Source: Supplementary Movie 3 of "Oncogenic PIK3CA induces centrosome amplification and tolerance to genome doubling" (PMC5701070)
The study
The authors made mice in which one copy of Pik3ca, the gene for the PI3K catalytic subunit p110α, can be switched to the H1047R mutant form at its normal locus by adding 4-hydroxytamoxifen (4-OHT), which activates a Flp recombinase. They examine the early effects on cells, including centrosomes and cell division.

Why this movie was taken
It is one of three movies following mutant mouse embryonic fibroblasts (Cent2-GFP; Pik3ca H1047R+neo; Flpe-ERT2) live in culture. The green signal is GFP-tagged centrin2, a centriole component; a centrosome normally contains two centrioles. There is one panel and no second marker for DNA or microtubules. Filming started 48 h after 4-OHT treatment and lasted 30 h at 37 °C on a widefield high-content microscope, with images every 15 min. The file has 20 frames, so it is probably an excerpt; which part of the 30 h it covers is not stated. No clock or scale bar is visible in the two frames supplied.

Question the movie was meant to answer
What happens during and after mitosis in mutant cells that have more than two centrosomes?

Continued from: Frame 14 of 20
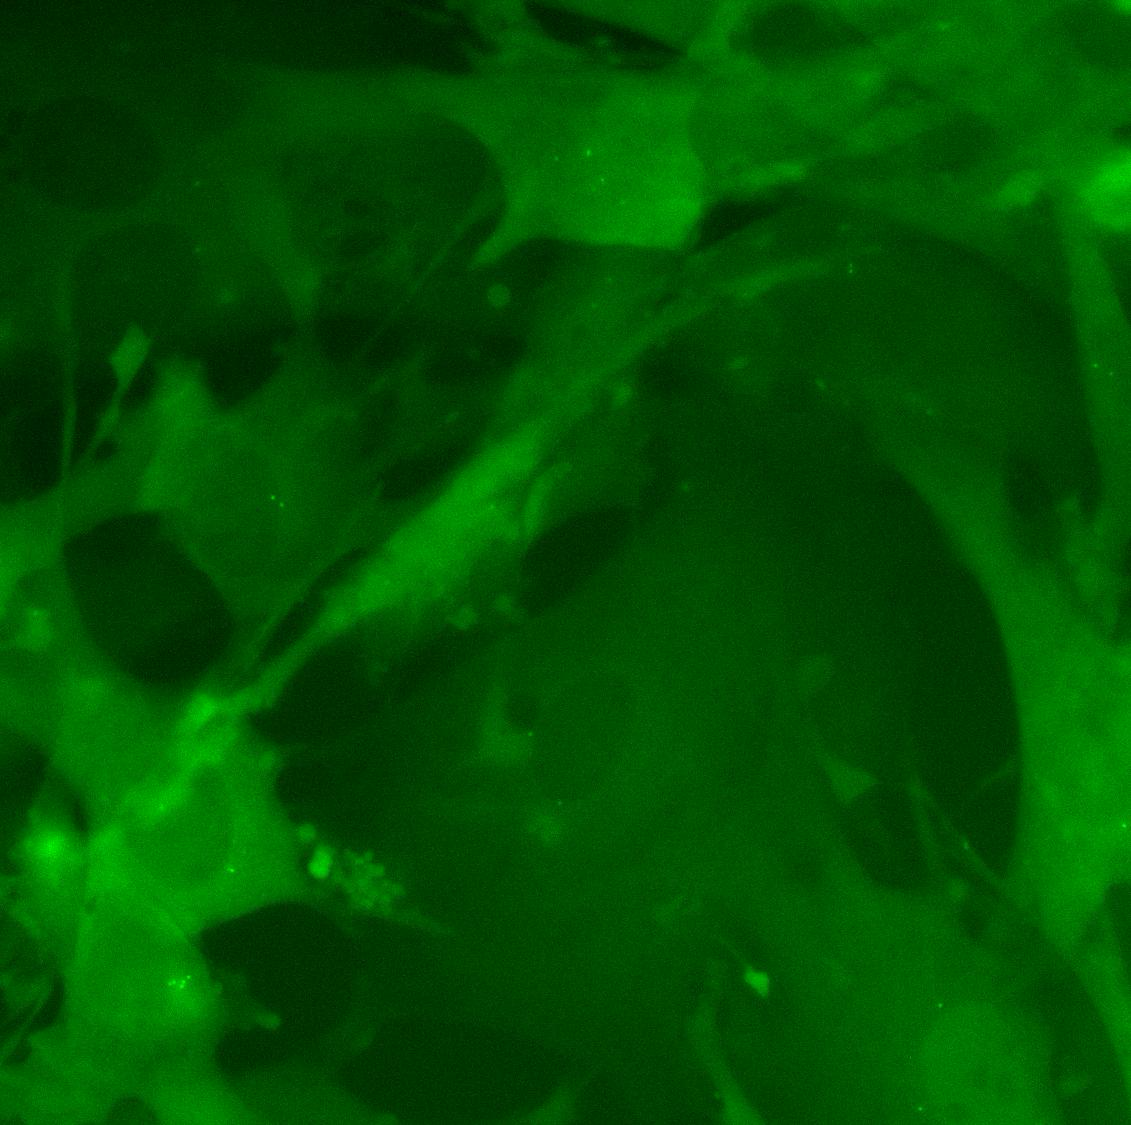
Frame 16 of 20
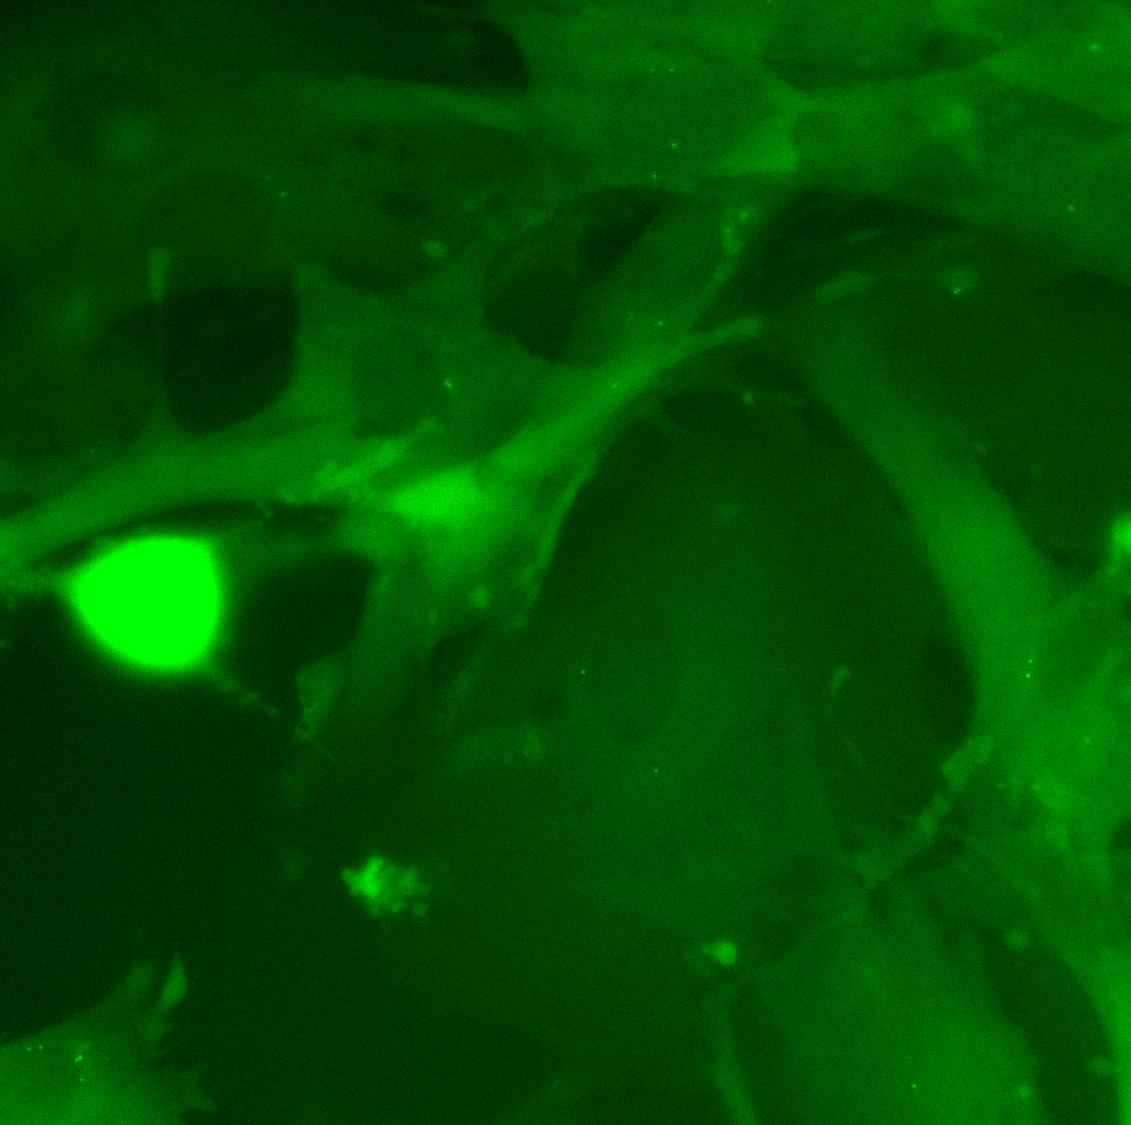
The two daughters stay in interphase, while a fibroblast in the crowded cluster probably rounds up for mitosis. The cluster's central cell first spreads into a star shape with a clear nuclear outline and two single centrin2 points on opposite sides of that nucleus, as expected if two centrosomes have separated before mitosis. By the current frame its footprint is empty, and a compact, intensely bright cell sits at its upper border, trailing beaded retraction fibres. Cortical stiffening and adhesion loss at mitotic entry would fit, as would contraction before death. A bright cell first seen at the edge could instead have moved in, but a rounded cell would have had to cross a long distance in one step. Its saturated body hides any centrioles.

The probable sister loses contact with this neighbour and moves away. Its centrin2 points align in a short row with one apart, then loosen into a group with others nearby, about five or six in all, so surplus centrioles persist after division without staying tightly clustered. The other daughter flattens and dims among its neighbours, with about five points and then four, though overlap blurs ownership. Both daughters thus probably keep extras, and nothing here shows a clearly unequal share.

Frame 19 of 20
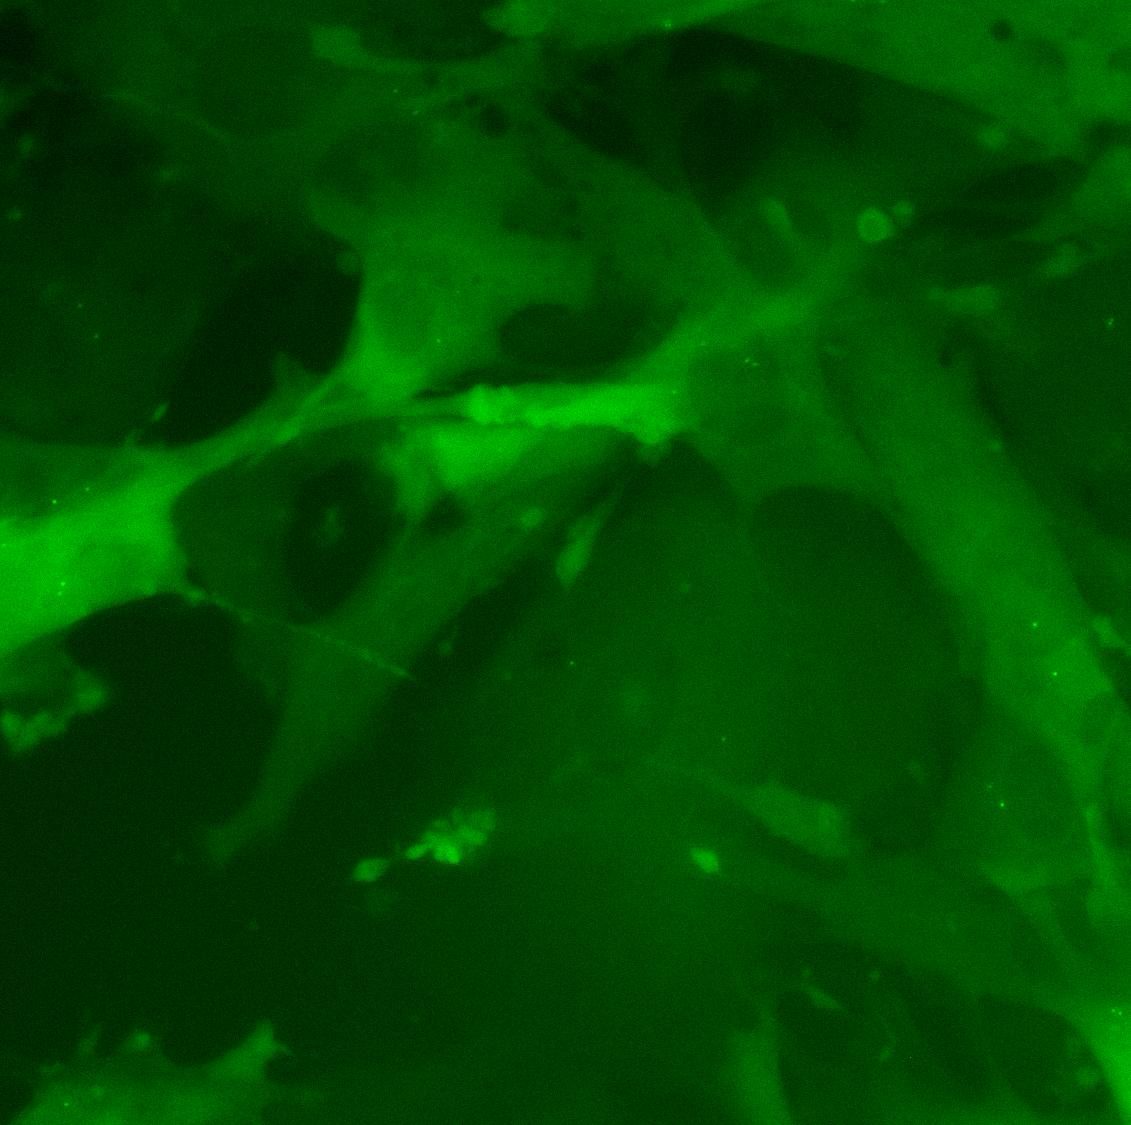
The rounded fibroblast in the crowded cluster divides in two, so its earlier compaction was mitotic rounding and the death alternative from the last note can be dropped. It splits into a compact round body and a crescent-shaped one with long arms, and both then flatten quickly and elongate in opposite directions. Adhesions and actin-driven protrusion are probably returning as CDK1 activity falls. A thin beaded strand behind the outer daughter looks like a retraction fibre from its former arm, rather than an intercellular bridge.

As that daughter spreads and dims, a close pair of centrin2 points appears inside its bright body, the two centrioles expected in a newborn G1 cell. Two more points lie at its edge, where a dimmer neighbour overlaps it, and probably belong to that neighbour. Its bright, narrow sister shows no point that can be assigned to it. The probable mother showed only two separated points before rounding, so this looks like a division with an ordinary centrosome number, although each point could hide a centriole pair or more.

The probable sister from the first division is slipping out of view, so its falling point count does not mean centriole loss.

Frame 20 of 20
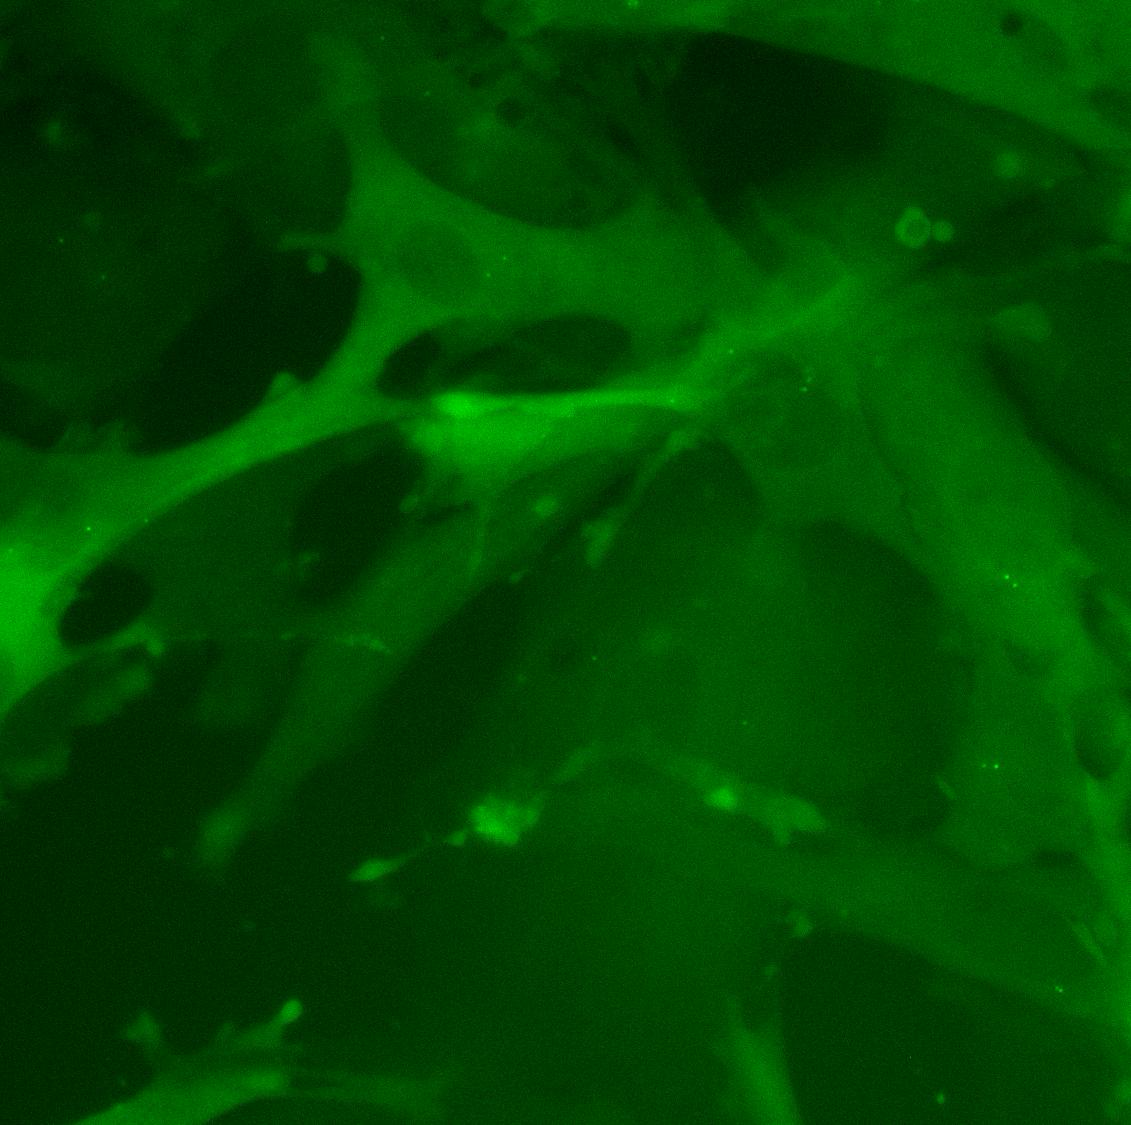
The daughters of the second division continue their return to interphase. The outer one migrates away and thins, probably with actin protrusion leading and myosin contracting the rear. Its bright body slips partly out of view while a tapered arm stretches back toward the other cells. The beaded strand has swung but its far end still holds away from the sister, while its near end stays joined to the daughter's lower rim as a hole opens behind it; this supports a retraction fibre over a bridge. The daughter's close centriole pair is no longer readable, and the two points left along the arm are probably the neighbour's. Its narrow sister loses its lobed edge and draws out smooth and thin, with no centrioles that can be assigned to it.

A spread cell beside them shows a clear nucleus and two nearby points, compatible with a normal G1 count.

Overall, the movie shows that a fibroblast with surplus centrioles can finish a two-way division, with extras probably persisting in both daughters. Spindle geometry, chromosome segregation and longer-term survival stay unseen, and without a wild-type comparison the movie alone cannot attribute this to H1047R.

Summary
A centrosome is normally copied once per cycle, so a mitotic cell has two spindle poles; surplus centrosomes threaten that order unless they cluster. Times assume consecutive frames are 15 min apart, which is not certain. In these Pik3ca H1047R fibroblasts, one migrating cell carried about five centrin2 points by 45 min (frame 4) and six or seven around a single nucleus by 1.5 h (frame 7). It probably entered mitosis by 2 h (frame 9), rounded on retraction fibres, and split in two by 2.5 h (frame 11). Its daughters flattened and moved apart from 2.75 h (frame 12), probably as CDK1 activity fell, adhesions re-formed and actin protrusion resumed. By 3.25 h (frame 14) both still held about four or five points, and by 3.75 h (frame 16) one held about four and the probable sister five or six. A second fibroblast, probably one with two separated centrin2 points and so perhaps a normal centrosome number, had rounded by then and had split by 4 h (frame 17); its daughters were spreading at 4.75 h (frame 20). Most other cells stayed in interphase.

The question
The movie answers partly. A mutant fibroblast with too many centrioles, probably more than two centrosomes (frames 4, 7), completed a division into two visible cells (frames 11, 12). Both daughters re-spread without visible death or re-fusion while they could be followed, and both probably kept surplus centrioles in roughly similar numbers (frames 12 to 16), in a tight group in one and more scattered in the other. Clustering into two poles is the likeliest route; in other work most tetraploid mouse fibroblasts with intact p53 cluster their extra centrosomes (PMC3208627). However, bright cytoplasm hid the centrioles during mitosis. Spindle geometry, chromosome segregation and abscission are therefore unseen, and cell overlap makes counts and tracking uncertain. One case, without a wild-type comparison, cannot show how common this is or that H1047R causes it.

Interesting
First, the mother's nucleus covers about twice the area of neighbouring nuclei and about 1.5 times that of the probable second mother shortly before her mitosis (frames 7, 8, 11, 12). She may be tetraploid after an earlier failed cytokinesis, which would double centrosomes and genome together; with eight centrioles in G2, six or seven visible points would fit, and so would about four in each daughter. Confidence is low to moderate, since flattening also enlarges nuclei. DNA content with centriole counts, and longer lineage tracking, would test it.

Second, she went from flat to cleaving within about three frames (8 to 11), while the second cell, apparently with two centrosomes, took about two (15 to 17). Any delay from sorting out extra centrosomes was therefore short, perhaps one frame, so hers may have been grouped early or the checkpoint satisfied quickly. Confidence is low because frames are coarse and there is one cell of each kind. Histone and tubulin reporters imaged every minute or two, with and without HSET inhibition, would test it.

Third, the daughters separated within about 10 degrees of the mother's long axis before rounding (frames 7, 8, 11). In other cells, retraction fibres guide spindle position and keep a memory of interphase shape (PMC7614879); they may still do so despite surplus centrosomes. Confidence is moderate for the alignment and low for the cause; micropatterned adhesion or laser-cut fibres would test it.

